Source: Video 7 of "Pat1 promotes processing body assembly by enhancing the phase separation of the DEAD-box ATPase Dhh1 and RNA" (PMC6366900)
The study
The authors use budding yeast (Saccharomyces cerevisiae) and purified proteins to test how Pat1, Not1 and the DEAD-box ATPase Dhh1 affect processing bodies (PBs), cytoplasmic granules of mRNA and protein.

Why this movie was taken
It is the wild-type DHH1 member of a set of three; the others show cells overexpressing Pat1 (Video 8) and cells with the catalytically dead dhh1-DQAD mutant (Video 9). Cells express Dcp2-mCherry (shown in grey), a decapping enzyme component used as a PB marker. They were grown in raffinose, given 2% galactose for 2 h, then starved of carbon for 30 min to induce PBs. Cycloheximide (50 µg/mL), which blocks translation elongation and traps mRNAs on ribosomes, was then added. Single panel, wide-field fluorescence, single plane per frame, 5 min intervals. The stated observation period is 90 min, but the file has about 24 distinct frames, so its exact span is unsure. No clock, label or scale bar is visible in the frames supplied.

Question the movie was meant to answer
How do Dcp2-mCherry foci behave over time in cycloheximide when Dhh1 is wild type?

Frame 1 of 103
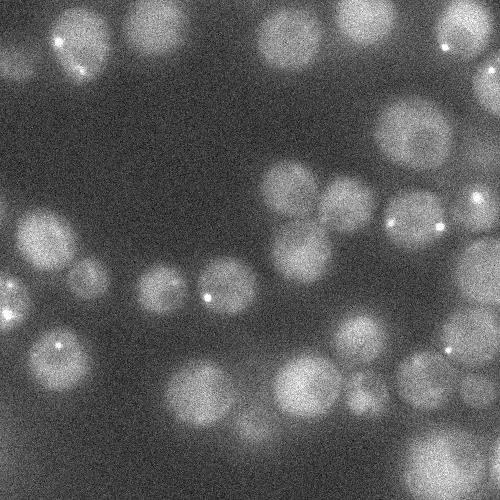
The starved yeast cells have gathered part of their Dcp2 into processing bodies. About nine in-focus cells hold one or two compact Dcp2-mCherry foci, often near the cell edge, over a diffuse cytoplasmic pool. Many others show only the diffuse pool, although a single focal plane will miss some foci. The darker round areas in some cells are probably vacuoles, which exclude the protein.

Dcp2 is the catalytic subunit of the decapping enzyme, which removes the mRNA 5′ cap and commits the transcript to decay. From other work, carbon starvation quickly shuts down translation initiation; ribosomes run off, and the freed mRNAs assemble with Dcp2, Pat1 and Dhh1 into these condensates. ATP- and RNA-bound Dhh1 favours assembly, with Pat1 promoting it, whereas Not1 stimulates Dhh1 to hydrolyse ATP, which is thought to release RNA and allow disassembly.

Cycloheximide now tests that balance. By holding mRNAs on ribosomes, it should cut the supply of new RNA to the bodies, so their persistence depends on how readily existing components leave. If wild-type Dhh1 cycles normally, the foci should fade and Dcp2 return to the cytoplasm. This frame is the starting point and shows no dynamics yet.

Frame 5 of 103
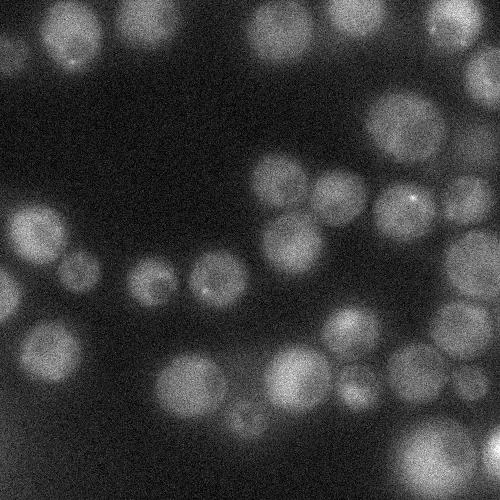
The processing bodies are coming apart quickly. Within what is probably the first 5 min interval after the starting frame, most of the compact Dcp2-mCherry foci have gone, and only four of the nine cells that held them keep any, usually much dimmer. A cell in the middle of the field and one near its edge each retain a weaker focus at nearly the same place, which suggests shrinkage. The cell that had two bright bodies now has one fainter spot elsewhere, either a body that moved or another entering the plane. Bleaching is unlikely, because the diffuse Dcp2 signal in the same cells is unchanged on average, but a focal shift could hide some foci.

With cycloheximide probably cutting off the supply of ribosome-free mRNA, losses now outrun assembly. In other work on starved yeast, photobleached Dhh1 in processing bodies recovers to about 80% within a minute, whereas Dcp2 there hardly exchanges (PMC5096884). So rapid Dcp2 loss more probably means that the RNA–protein network itself is dissolving than that Dcp2 was already shuttling freely. ATP hydrolysis by wild-type Dhh1 could drive this by releasing RNA, though this movie alone cannot show that Dhh1 is responsible. Dcp2 presumably returns to the cytoplasm, where so small a contribution would be hard to see.

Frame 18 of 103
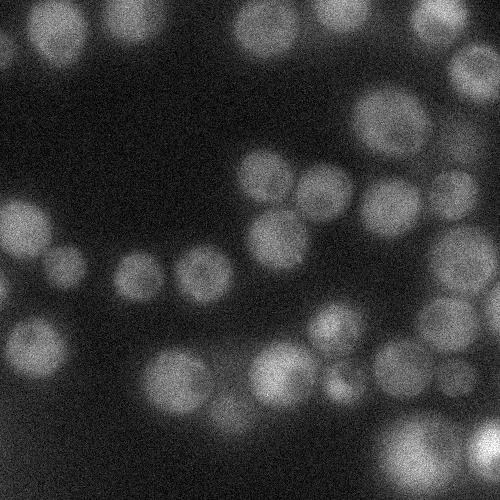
The cells have almost completed processing-body disassembly and now hold Dcp2 mainly as a diffuse cytoplasmic pool. The remaining distinct foci, including the brightest one, disappeared within the first roughly 5 min of this interval, and no bright focus returned over the next 10 min or so. A few faint specks remain or appear. One at the edge of a cell in the right-hand group is seen at a single time point; another, at the edge of a central cell, keeps its place over the last two time points with about a third of the contrast of the brightest starting body. That persistence makes it a probable small body rather than noise. The broad bright regions in two neighbouring cells persist, but they are probably cytoplasm beside a vacuole rather than processing bodies.

The sustained absence of bright bodies across many cells, with vacuole outlines still visible, makes a passing focal shift a less likely explanation for the earlier loss, although a single plane can still miss foci. Because Dcp2 fluorescence persists in the cytoplasm, wholesale Dcp2 degradation is unlikely. Even though carbon starvation presumably continues, the cells do not visibly rebuild large bodies, as expected if cycloheximide keeps mRNA on ribosomes while wild-type Dhh1 helps release what the bodies already held.

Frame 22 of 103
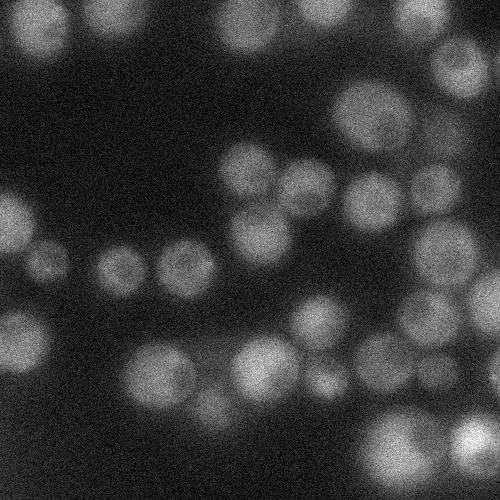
The cells hold the disassembled state over what is probably one more 5 min interval, keeping Dcp2 mainly as a diffuse cytoplasmic pool with no bright processing body re-forming. The faint speck at the edge of one central cell is gone, so it either dissolved or left the plane. A similarly faint speck now shows at the edge of another central cell, one that held a bright body at the start. It lies at a different place on the cell edge, so it could be a small body newly formed or one that has entered the plane; a single time point cannot tell. A weak spot in a cell only now partly in view at the field's edge cannot be counted as new assembly either.

Of the two neighbouring cells with broad bright regions, one now looks more even while the other keeps its patch. Together with shifted dark areas in several other cells, this fits vacuoles moving or a slight focus change, and supports reading those regions as cytoplasm rather than condensates.

The diffuse Dcp2 signal is about as strong as before, so the decapping enzyme remains present but mostly unassembled. Probably too little ribosome-free mRNA is available to rebuild large bodies, although these frames do not measure RNA or Dhh1 activity.

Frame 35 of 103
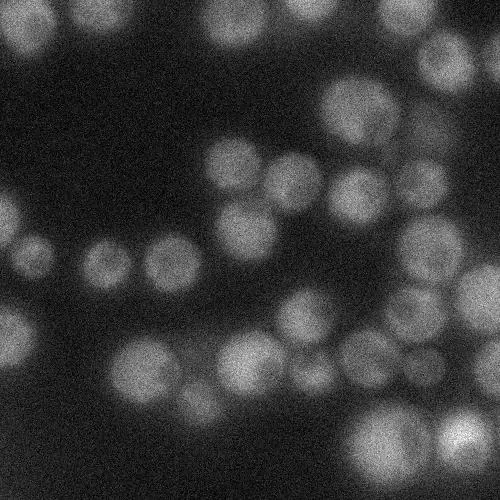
The cells stay in the disassembled state for probably another 15 min, about 40 min into the recording, with Dcp2 still diffuse and no bright, compact processing body re-forming in any of them. The cell at the field's edge that had a weak spot is now more fully in view and shows only diffuse Dcp2, so that spot was not the start of renewed assembly.

Within the cells, the vacuole outlines shift and some become clearer. The large cell above the central group gains a brighter patch of cytoplasm beside its vacuole only at the end, too broad and too recent to call a body.

This lasting absence fits a depleted pool of ribosome-free mRNA better than a brief disturbance after drug addition. Wild-type Dhh1 probably also keeps turning over any small Dcp2–RNA assemblies before they grow, but separating that from simple lack of RNA needs the dhh1-DQAD comparison.

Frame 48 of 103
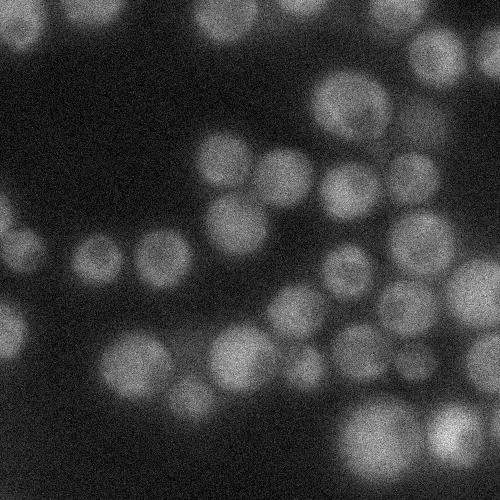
The cells remain in the disassembled state for probably another 15 min, about 55 min into the recording, with Dcp2 diffuse and no lasting processing body. A full-sized cell appears between neighbours within one interval. Budding yeast could not grow that fast, so it must have drifted or settled in. It offers a small independent check: this cell also holds diffuse Dcp2 around a darker, probable vacuole, without a bright focus. Its signal is similar to that of its neighbours, which argues weakly against heavy bleaching in the cells imaged throughout, since expression varies between cells.

The large cell above the central group loses its brighter patch by the next time point, so that was not a growing body. A small cell near the field's edge shows a similarly brief bright spot.

The cells thus show no visible recovery of assembly, probably because cycloheximide still keeps mRNA on ribosomes. This steady state adds no new evidence about Dhh1's own contribution.

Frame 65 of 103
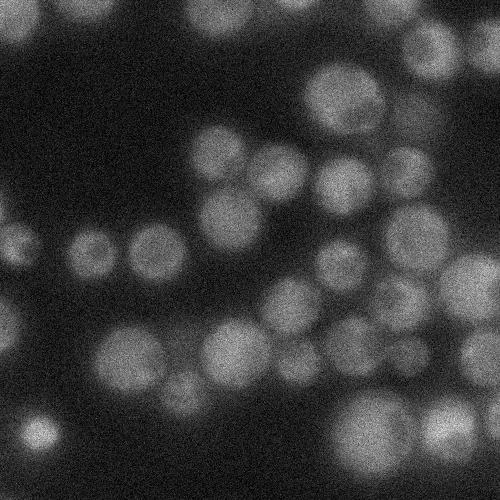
The cells remain disassembled through probably another 20 min, about 75 min into the recording, with Dcp2 diffuse in nearly all of them and no return of the bright, compact processing bodies seen at the start. A possible exception is a small cell at the field's edge, which gains a weak bright patch beside its probable vacuole within the first interval. The patch looks most compact at the next time point, then stays visible but broader. It could be a small body, but cytoplasm squeezed by a moving vacuole is more likely.

A small, bright, round object also appears within one interval, apart from the other cells. It is far larger than any earlier focus, so it is not a processing body; it probably drifted or settled in, perhaps as a small or dying cell with strong autofluorescence.

The cells therefore show no population-wide rebuilding, as expected if cycloheximide still limits ribosome-free mRNA. Cytoplasmic Dcp2 persists, so the enzyme itself is not obviously limiting.

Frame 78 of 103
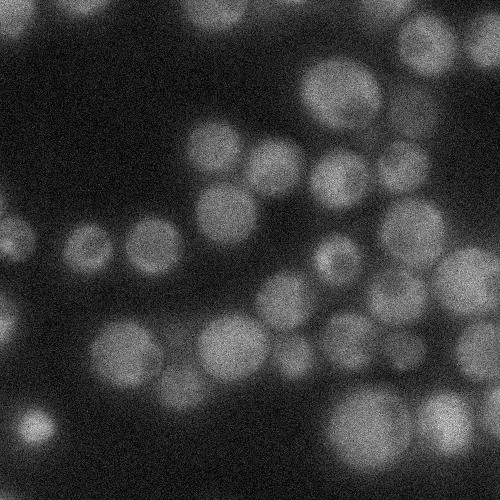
The cells still show no general rebuilding of processing bodies after probably another 15 min, about 90 min into the recording, and Dcp2 remains mostly diffuse. The clearest change is in the fairly small cell that settled into the central group about 40 min earlier. Its probable vacuole, which had blurred after being distinct on arrival, becomes sharp again over successive time points while the Dcp2 signal narrows to a bright crescent on the opposite side. This gradual, complementary change suggests a vacuole enlarging, moving into the focal plane or being brought there as the newly settled cell rolls, and so confining the cytoplasm, rather than a body condensing. A small focus within the crescent cannot be excluded.

The small cell at the field's edge loses its patch, then shows a compact spot again at the end, and a neighbour cut off by the edge also has a bright spot. These could be small bodies, but one time point cannot show that they last.

The bulk of the population therefore still fits a shortage of ribosome-free mRNA under cycloheximide, with enough Dcp2 but little visible assembly.

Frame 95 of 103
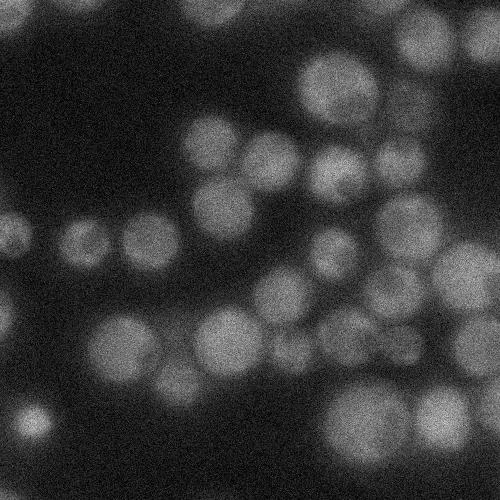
The cells remain disassembled over probably another 20 min, with Dcp2 still diffuse and no bright processing body forming. At 5 min per step this is about 110 min into the recording, past the stated 90 min, so the exact time is uncertain.

The two possible bodies at the field's edge do not last: both compact spots are gone or much weaker by the next time point, so they were not the start of sustained assembly, although either could have left the plane. In the small central cell, the bright crescent broadens and fades as the probable vacuole becomes less distinct. This paired reversal supports the earlier reading of cytoplasm confined by a vacuole, not a condensing body. In the bright cell above it, a dark area sharpens on one side, fades, then reappears lower in the cell, as a moving vacuole would.

The organelles thus keep rearranging while Dcp2 stays dispersed, probably still because little ribosome-free mRNA is available.

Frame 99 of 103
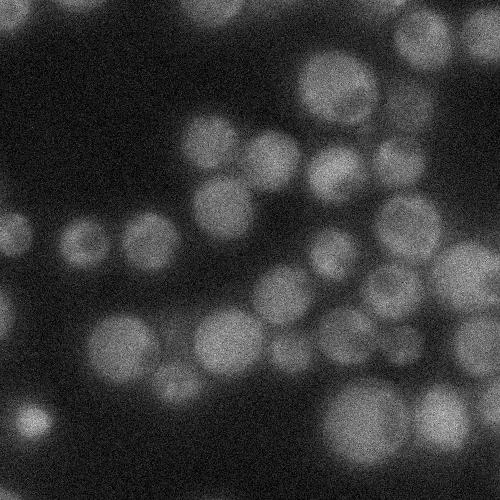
The cells remain disassembled over probably one more 5 min interval, with Dcp2 still diffuse and no compact processing body appearing in any of them. Only the cytoplasm's outline changes. In the bright cell above the small central one, the dark area widens toward one side while Dcp2 fills the opposite half. In the large cell near the top, a rounded dark area becomes clearer, and in a cell at the field's edge one fades. All fit vacuoles moving or passing through the focal plane.

Near the end of the recording, the cells have thus lost their bodies early, within roughly the first 10 min, and have not visibly rebuilt them since, while keeping their Dcp2. That is what one expects if cycloheximide withholds ribosome-free mRNA and wild-type Dhh1 lets existing components leave. The movie shows the loss and its persistence; assigning it to Dhh1's ATPase activity rests on comparison with dhh1-DQAD cells.

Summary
Yeast cells build processing bodies when untranslated mRNA gathers with Dcp2, Pat1 and Dhh1. From other work, Dhh1 bound to ATP and RNA favours assembly, and Not1-stimulated ATP hydrolysis favours release (PMC5096884). At the start, about nine of the carbon-starved cells held one or two compact Dcp2-mCherry bodies over a diffuse cytoplasmic pool. By about 5 min, only four of them kept a focus, usually dimmer. By about 10 min the bright bodies had gone, and they did not return through about 115 min (assuming 5 min steps, although the stated period is 90 min). A few faint specks, probably small bodies, showed until about 25 min, and rare compact spots at the field's edge later were brief. Dcp2 stayed in the cytoplasm: the signal in cells followed throughout was unchanged over the first 10 min and fell by only about 16% by the end, while probable vacuoles moved or passed through focus. The likely explanation is that cycloheximide kept mRNA on ribosomes, starving assembly, while the existing bodies dissolved. Neither RNA nor Dhh1 activity was visible.

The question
With wild-type Dhh1, Dcp2-mCherry foci are lost rapidly in cycloheximide and large ones do not visibly rebuild. For this population the movie answers clearly: foci above one contrast threshold fall from 13 in frame 1 to 5 in frame 5 and one faint speck by about 10 min, with none in frames 48, 78 and 99. This is faster than the roughly 60% loss of Dhh1-GFP foci at 20 min reported earlier (PMC5096884). A single plane can miss small foci, and 5 min sampling does not resolve the rate of loss.

The companion movies help with mechanism. By the same measure, the dhh1-DQAD cells of Video 9 fall from 32 foci to 24 at about 10 min, 18 at 25 min and 7 at 55 min, and still show several at the end. Pat1-overexpressing cells (Video 8) fall from 86 to 39 at 10 min, 11 at 25 min and about one by 50 min. Slower loss when Dhh1 cannot hydrolyse ATP supports a role for its ATPase activity. Each is one field with a different starting number, and there is no untreated control among these movies, so they cannot show alone that cycloheximide caused the loss.

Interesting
Genetically matched cells differ at the start: many show no focus and some show two, often near the cell edge. Starvation response or Dcp2 level may vary, and vacuoles may push bodies outward. The difference is clear, but one plane exaggerates it, so I am moderately sure. Z-stacks with a vacuole marker and single-cell Dcp2 measurements would test this.

Some cells keep a dim focus at about 5 min when most have lost theirs. Starting size does not obviously explain it: in one two-body cell the dimmer body is the one that remains, although the brightest starting bodies saturate the image. The drug may act unevenly, or foci may leave the plane, so I am unsure. Z-stacks every 10–20 s, relating unsaturated initial brightness to lifetime, would separate these.

Dcp2 disappears from bodies within minutes although other work finds that it barely exchanges in them, while Dhh1 exchanges in under a minute (PMC5096884). Dissolution of the whole RNA–protein network would reconcile the two, but this is a guess. Imaging Dhh1 and Dcp2 together every few seconds after cycloheximide would show whether Dhh1 leaves first.

